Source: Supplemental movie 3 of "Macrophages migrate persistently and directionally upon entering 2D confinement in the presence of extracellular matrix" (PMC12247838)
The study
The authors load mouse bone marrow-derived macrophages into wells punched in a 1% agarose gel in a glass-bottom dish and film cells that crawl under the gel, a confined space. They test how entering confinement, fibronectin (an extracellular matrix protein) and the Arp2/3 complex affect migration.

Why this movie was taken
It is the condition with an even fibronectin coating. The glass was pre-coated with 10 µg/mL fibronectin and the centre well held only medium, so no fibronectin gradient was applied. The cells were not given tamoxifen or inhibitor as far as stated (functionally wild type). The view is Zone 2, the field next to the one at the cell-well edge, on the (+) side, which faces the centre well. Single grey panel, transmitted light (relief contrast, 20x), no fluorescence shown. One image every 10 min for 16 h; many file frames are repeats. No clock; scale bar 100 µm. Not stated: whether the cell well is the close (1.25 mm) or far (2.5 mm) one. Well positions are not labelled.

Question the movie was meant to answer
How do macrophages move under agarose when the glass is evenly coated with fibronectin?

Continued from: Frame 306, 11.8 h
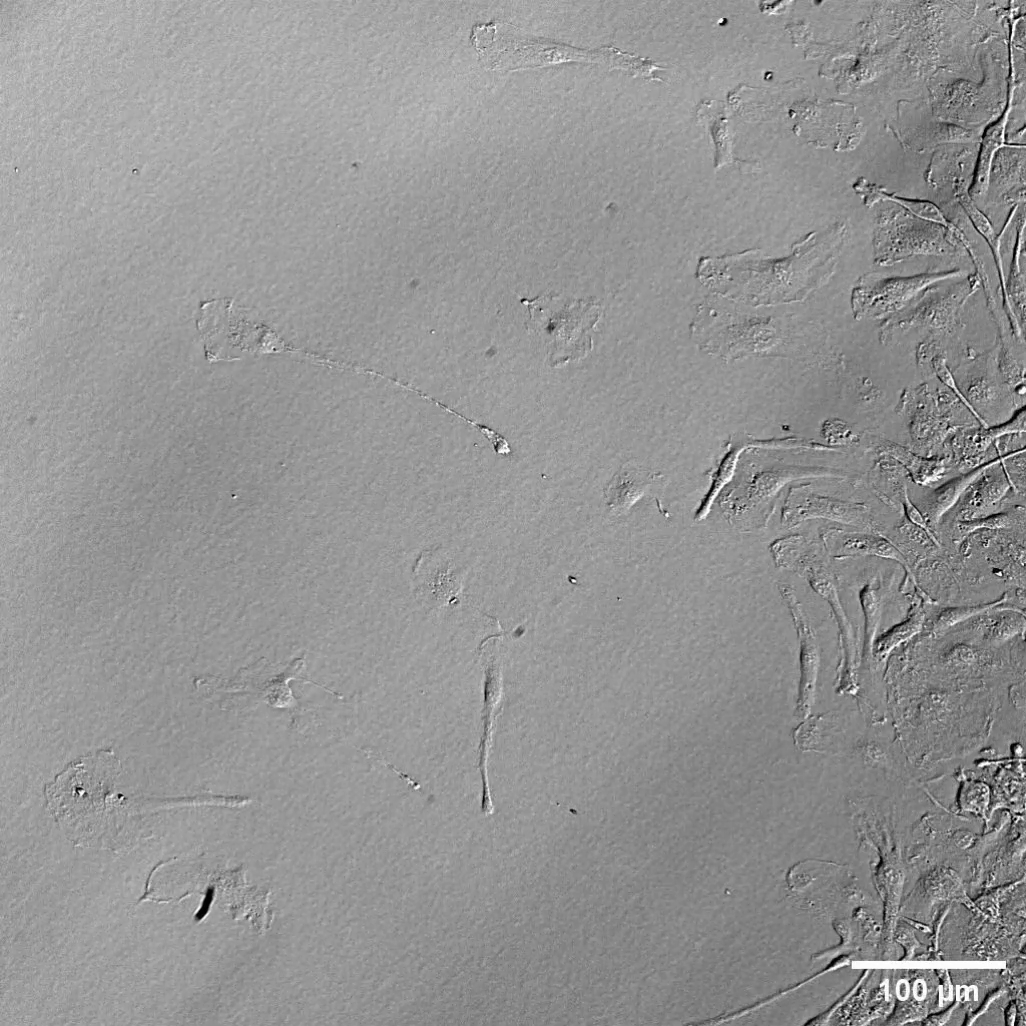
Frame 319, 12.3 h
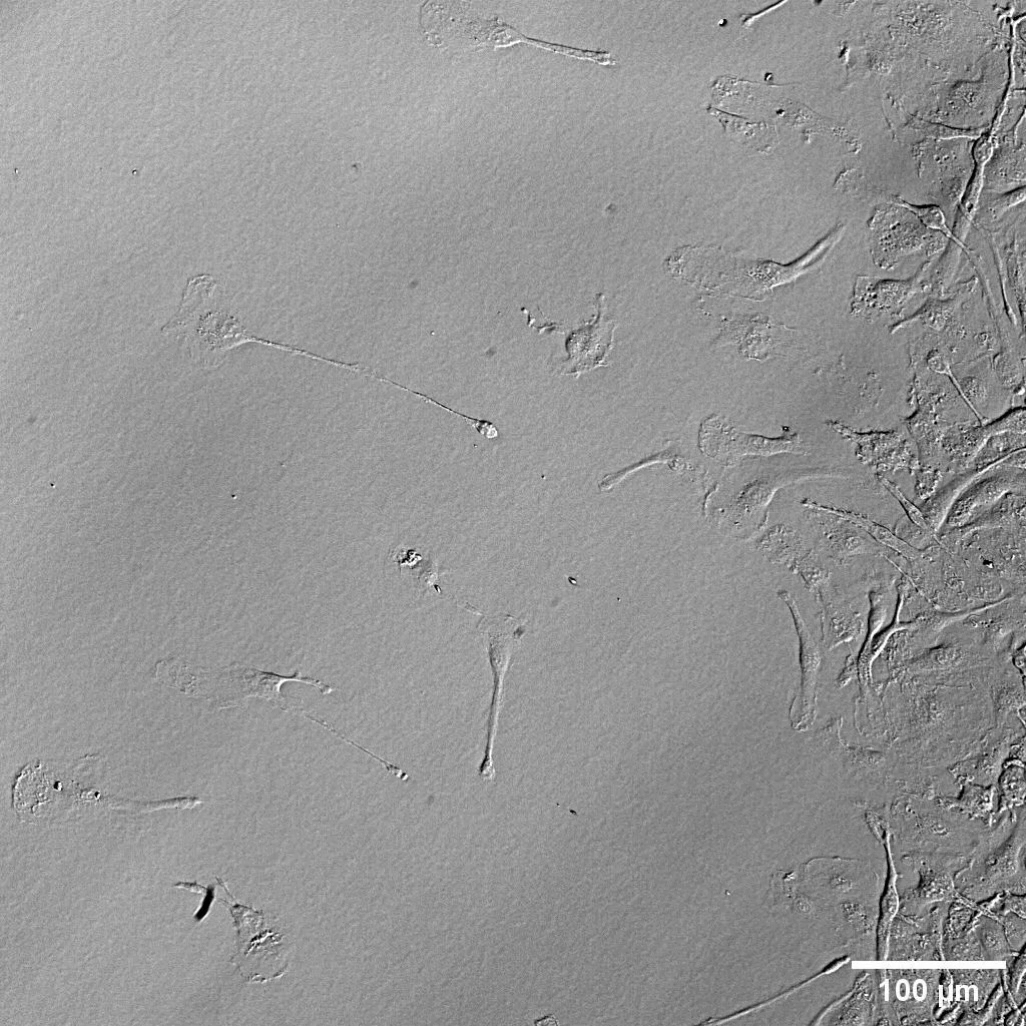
Sudden contraction, rather than gradual rear release, now resets several macrophages. The tailed follower stays a spread sheet until 12.1 h, then within about 10 min bunches into small refractile lumps trailing a strand. It has done this repeatedly since about 4.8 h, every half hour or so, and re-spread each time, so a recurring contraction of its front is likelier than mitosis, detachment or death. The upper outer cell also crumples inward, leaving beaded remnants of its outward process. The lowest cell draws in its outward margin and shifts toward the crowd.

The formerly hooked cell reverses again: its open-side front narrows to a tail while its former rear reaches toward the crowd, so its outward travel did not last. Conversely, the large crowd-edge sheet polarises, its lamella gaining about 20 µm outward as its rear gathers into a thick tail.

The upper-border macrophage couples front and rear (about 30 µm each). The leading cell's bulb lets go suddenly, moving about 13 µm in one 10 min step against 23 µm at its front overall. The double-tailed cell's thread runs visibly to its bulb, so its rear is still attached.

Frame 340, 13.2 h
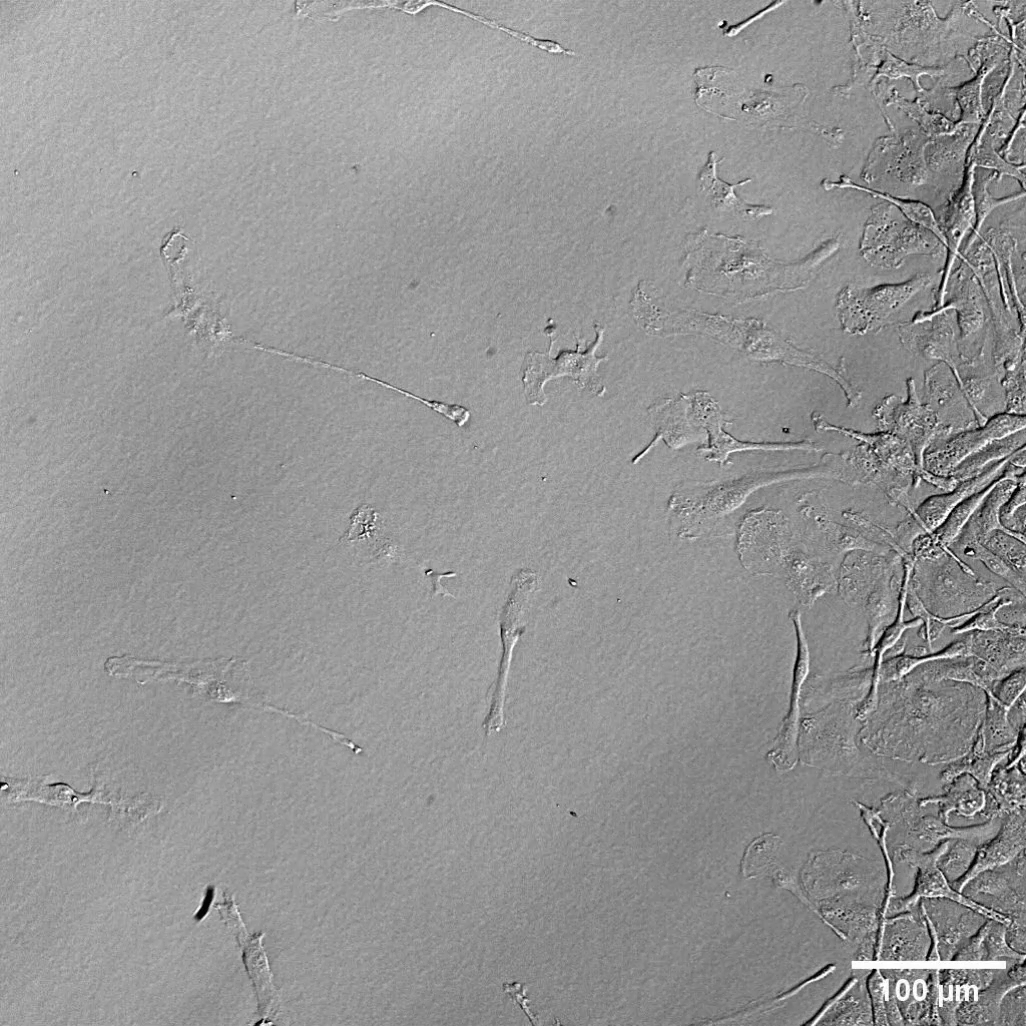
Spreading and collapse prove reversible in these macrophages, so losing a front need not end their migration. The tailed follower keeps pulsing: it re-spreads by 12.5 h, crumples again near 12.8 h and re-spreads, its body shifting about 40 µm outward overall. Repeated myosin II contraction is a likely driver, though myosin is not labelled. A small branched piece holding its captured particle lags behind; whether this is tethered rear or torn off is not yet clear. The upper outer cell likewise re-spreads in place with several arms.

The double-tailed cell absorbs its stub, and front and bulb each advance about 33 µm (0.65 µm/min), so coupling returns. The leading cell's fan instead narrows into a process veering along the border; its body barely moves while its bulb slides about 20 µm. The lower pioneer's front leaves view.

Near the crowd, a flat cell polarises and extends about 55 µm outward, while the large sheet beside it loses its new polarity. The formerly hooked cell fans outward by 12.8 h, then returns to overlap its crowd-edge neighbour, so contact doesn't reliably repel it.

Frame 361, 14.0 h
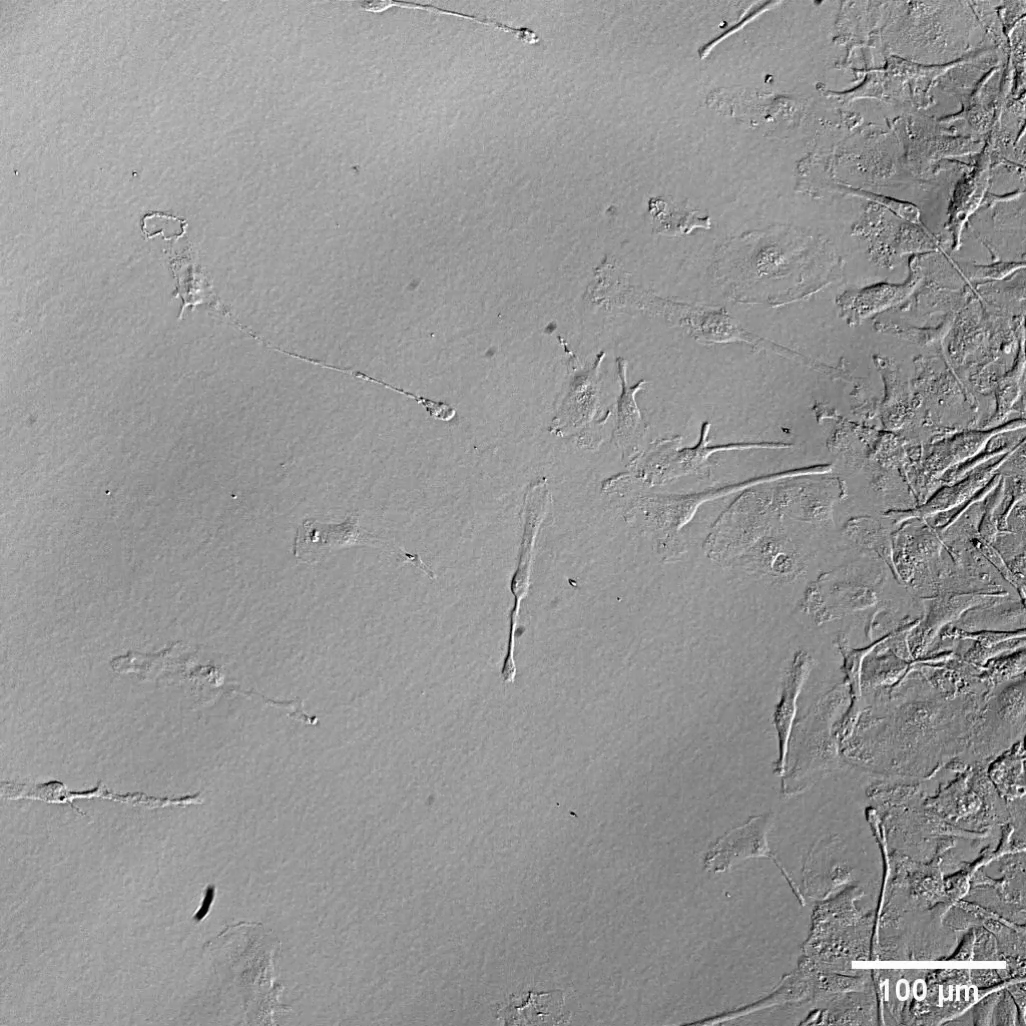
Several crowd-edge macrophages now establish single fronts facing open space, extending the invasion. The recently polarised flat cell gains about 30 µm at both fan and body while its tail thins, and the long-tailed cell beneath gains about 35 µm as its tail end lags. A spread sheet beside them separates from its neighbour, moving about 40 µm outward with a forked rear. By contrast, the large sheet above absorbs its tail and rounds up in outline, again without a front.

Farther out, rear release dominates where fronts stall: the double-tailed cell's bulb slides about 35 µm with almost no frontal gain. The newcomer travels fastest, its front advancing about 60 µm (1.2 µm/min), but along the border.

The tailed follower crumples and re-spreads once more. A strand now joins it to the small branched piece, which follows by about 20 µm with the captured particle, so this is probably its tethered rear.

A crowd cell's process touches the short spindle by 13.7 h, then withdraws, consistent with contact inhibition.

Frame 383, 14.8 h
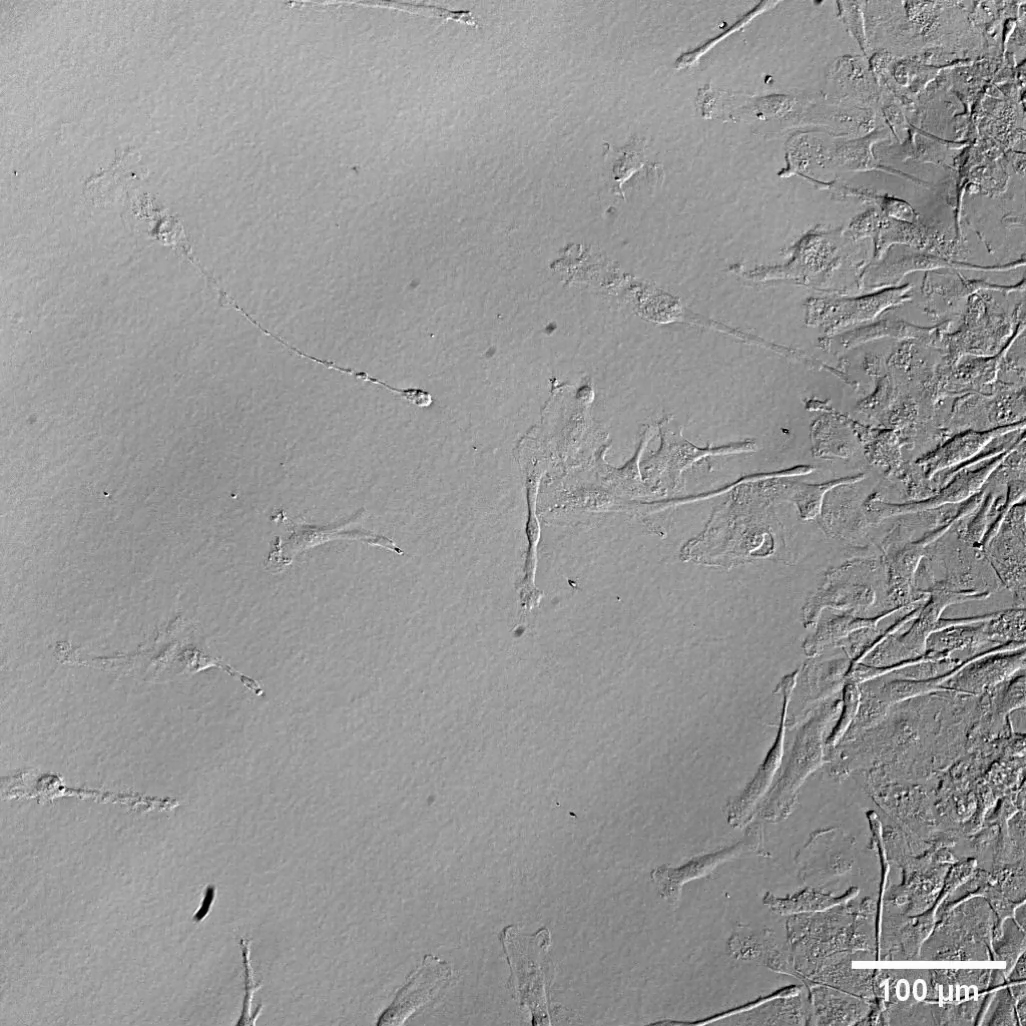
Crowd-edge macrophages increasingly convert sheets into single outward fronts, so the invasion keeps broadening. The short spindle builds a fan facing open space and gains about 40 µm, while its sheet-like neighbour elongates alongside it, both now pointing the same way. Contact here accompanies alignment rather than repulsion. The sheet with the forked rear advances about 35 µm, drawing that rear in. The flat cell's body moves about 40 µm but its tail tip stays put, probably still held by fibronectin adhesions. The large sheet above appears to contract by 14.4 h into a body with one narrow outward process.

Farther out, the leading cell re-forms a thin front and gains about 40 µm against about 17 µm at its bulb: a stretch phase. The double-tailed cell's front and bulb each gain about 40 µm. The tailed follower's rear is now continuous with its body, supporting a tether. A spindle travelling along the border meets a cluster; its rear slides about 45 µm but its front only about 20, consistent with stalled protrusion.

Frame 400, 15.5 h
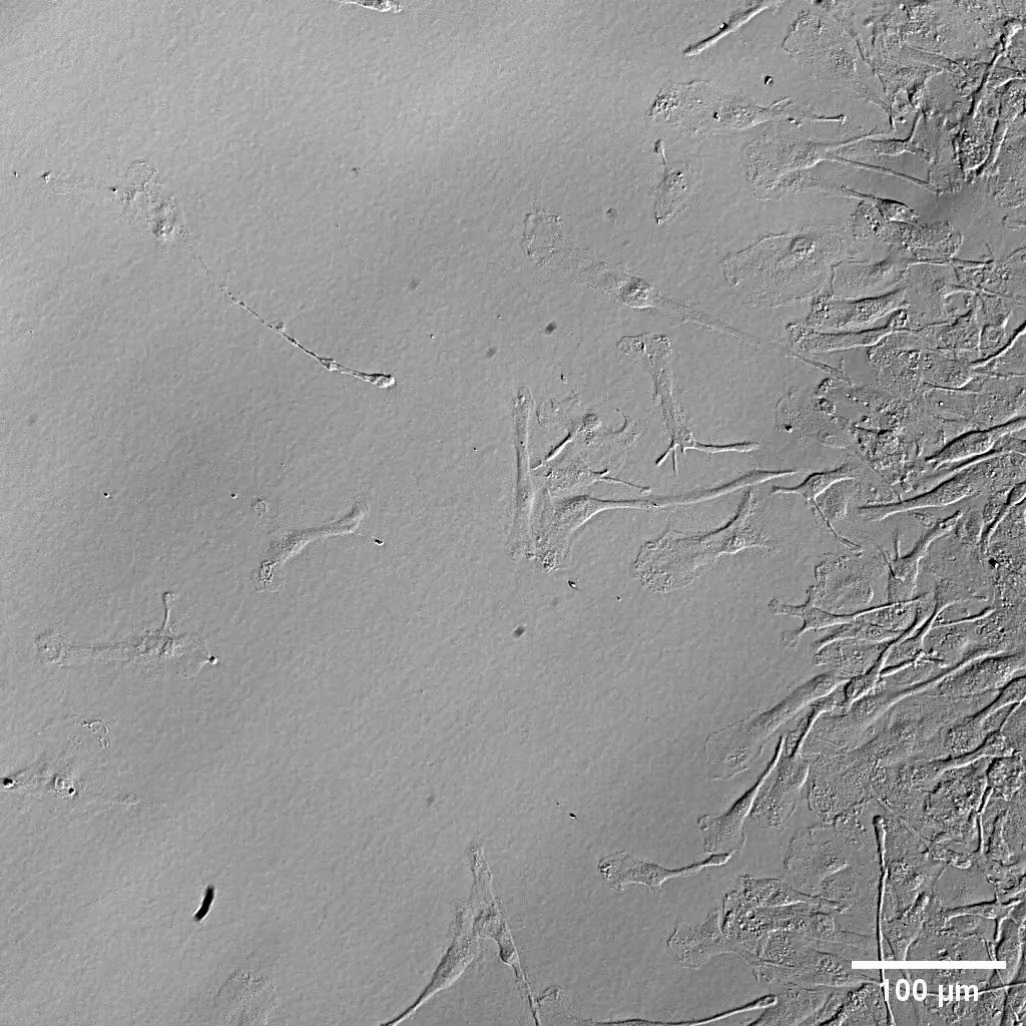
Invasion keeps broadening from the crowd's edge, where more macrophages hold a single outward front. The forked-rear sheet advances about 33 µm and stretches into a polarised cell; the ring-like structure at its rear vanishes between 15.4 and 15.5 h, perhaps a vacuole collapsing or a fold smoothing out. Near the top, a cell gains about 35 µm as its rear thins to a tail, while lower down a thin lamella pushes out beside the paired spindles. The large contracted cell re-spreads without a clear front.

The leading cell loses its thin lamella, leaving a fine strand, and its body stalls. Its bulb nearly holds until about 15.2 h, then slides roughly 25 µm (over 1 µm/min), probably as myosin II overcomes its adhesions.

The spindle stalled at the cluster now slides past, both ends gaining about 30 µm, so contact only delayed it. Two cells entering from below converge until their fans overlap, without visible repulsion. The upper outer cell moves about 30 µm crowdward: headings remain mixed.

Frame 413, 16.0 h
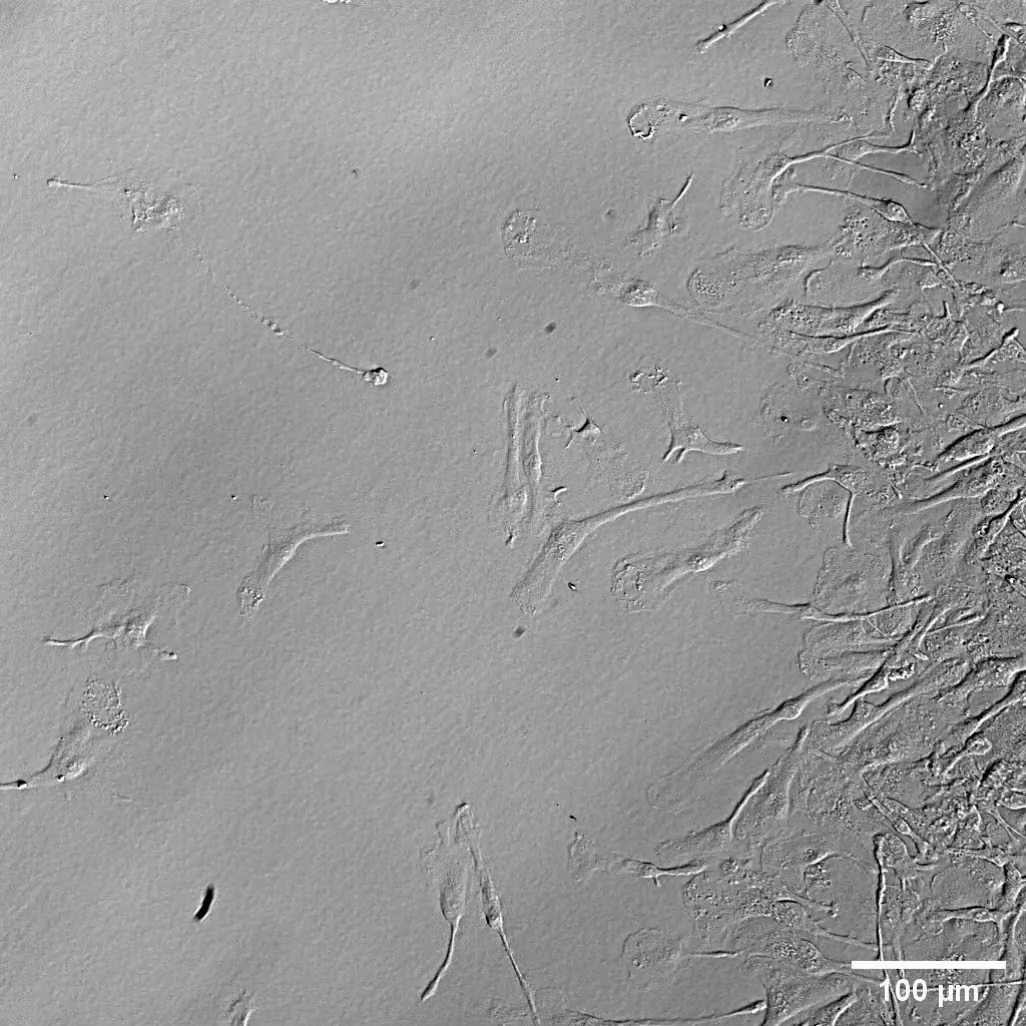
Crowd-edge macrophages finish the movie converting spread sheets into polarised cells, so the outward invasion continues. The lamella beside the paired lower spindles gains about 40 µm (1.3 µm/min) and stretches its cell. The large re-spread sheet higher up draws into an elongated body with an outward fan, and the forked-rear cell gathers its two prongs into one tail while its front gains about 15–20 µm.

Farther out, polarity is less secure. The leading cell stays stalled, its bulb sliding only about 5 µm as the thread thins. Below it, the double-tailed cell, now branched, narrows its long outward lamella and spreads a new sheet sideways, and the lowest outer cell extends a ruffled front partly toward the crowd. The two converged cells advance side by side, without repulsion.

Even fibronectin therefore supports net outward spread with mixed individual headings. Because the cells start crowded on one side, dispersal alone could produce that spread, and this movie cannot exclude other cues.

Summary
Macrophages under agarose travel by keeping one actin-driven front while adhesions at the rear let go, probably under myosin II tension. At 0 h a crowd on one side borders nearly empty fibronectin-coated glass. By 16 h its edge has advanced roughly 100–160 µm, depending on where the edge is drawn, and scattered pioneers span most of the field. Cells with a lasting fan and tail advance at about 0.5–0.6 µm/min, in bursts of 1 µm/min or more. The leading cell's front covers about 500 µm and its bulb about 350 µm, alternating between stretching and rear catch-up (catch-up at 8.1–8.9 h, stretching at 11.3–11.8 h) before its front stalls near 15.5 h. Round sheets and branched cells gain little, and two cells near the border, the short spindle (2.2–8.9 h) and the formerly hooked cell (8.1–12.3 h), repeatedly swap ends. The pioneer (6.0 and 11.7 h) and the tailed follower (10.0 h) also capture particles in their path and carry them. From about 13 h, several sheets at the crowd's edge polarise outward, continuing the invasion. One cell divides (6.2–6.8 h), so crowding does not come from migration alone. Myosin and adhesion roles are inferred, because neither is labelled.

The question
Partly answered. On even fibronectin, macrophages invade confinement individually, mostly with a lamellipodium and a long tail, and progress depends on how long polarity lasts. The frames at 0, 6.8, 9.8, 12.3 and 16.0 h show net outward spread. Headings are mixed: the newcomer runs along the border (11.3–14.0 h), and the upper outer cell moves crowdward (10.3 and 15.5 h). Uniform coating therefore permits invasion without an applied gradient. In the companion movie of the (−) side with the same coating (supplemental movie 4), cell coverage also rises over the film (from about 32 to 43% of the field, against 20 to 37% here, from different starting densities), so spread does not require facing the centre well. This movie cannot say whether the outward bias exceeds dispersal from a crowd, or whether fibronectin changes speed or direction. That needs tracked cells, uncoated and gradient conditions, and known well positions; some pioneers also leave view.

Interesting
1. The leading cell's front-to-bulb length rises from about 130 µm to about 220 µm by 8.1 h, falls to about 190 µm by 9.3 h and reaches about 250 µm by 16 h, while its bulb slides, sometimes in sudden steps (12.0 h), without breaking free. Rear release, rather than protrusion, may limit it. The lengthening is clear; the cause is a guess, although macrophages lacking RhoA and RhoB retract their tails poorly (PMC4848558). Label paxillin and myosin II, vary fibronectin density, or inhibit ROCK.

2. The short spindle and the formerly hooked cell reverse repeatedly, the latter at 8.5–8.9 h without touching another cell, so polarity may switch internally between two poles. The switching is clear; contact contributes uncertainly (touch preceded retraction at 9.3 h in the hooked cell, but the short spindle aligned with a neighbour at 14.8 h). Image Rac and RhoA biosensors in isolated cells, then add neighbours.

3. The tailed follower bunches its front and re-spreads about twenty times between 4 and 14 h, roughly every half hour, while still advancing; the leading cell's body varies less. Contractile pulses, perhaps triggered by gel pressure, could explain this. The repetition is clear, but the true period is not, because 10 min sampling is close to the cycle itself. Film every few seconds with calcium and membrane reporters, vary gel stiffness, and inhibit Piezo1 or myosin II.

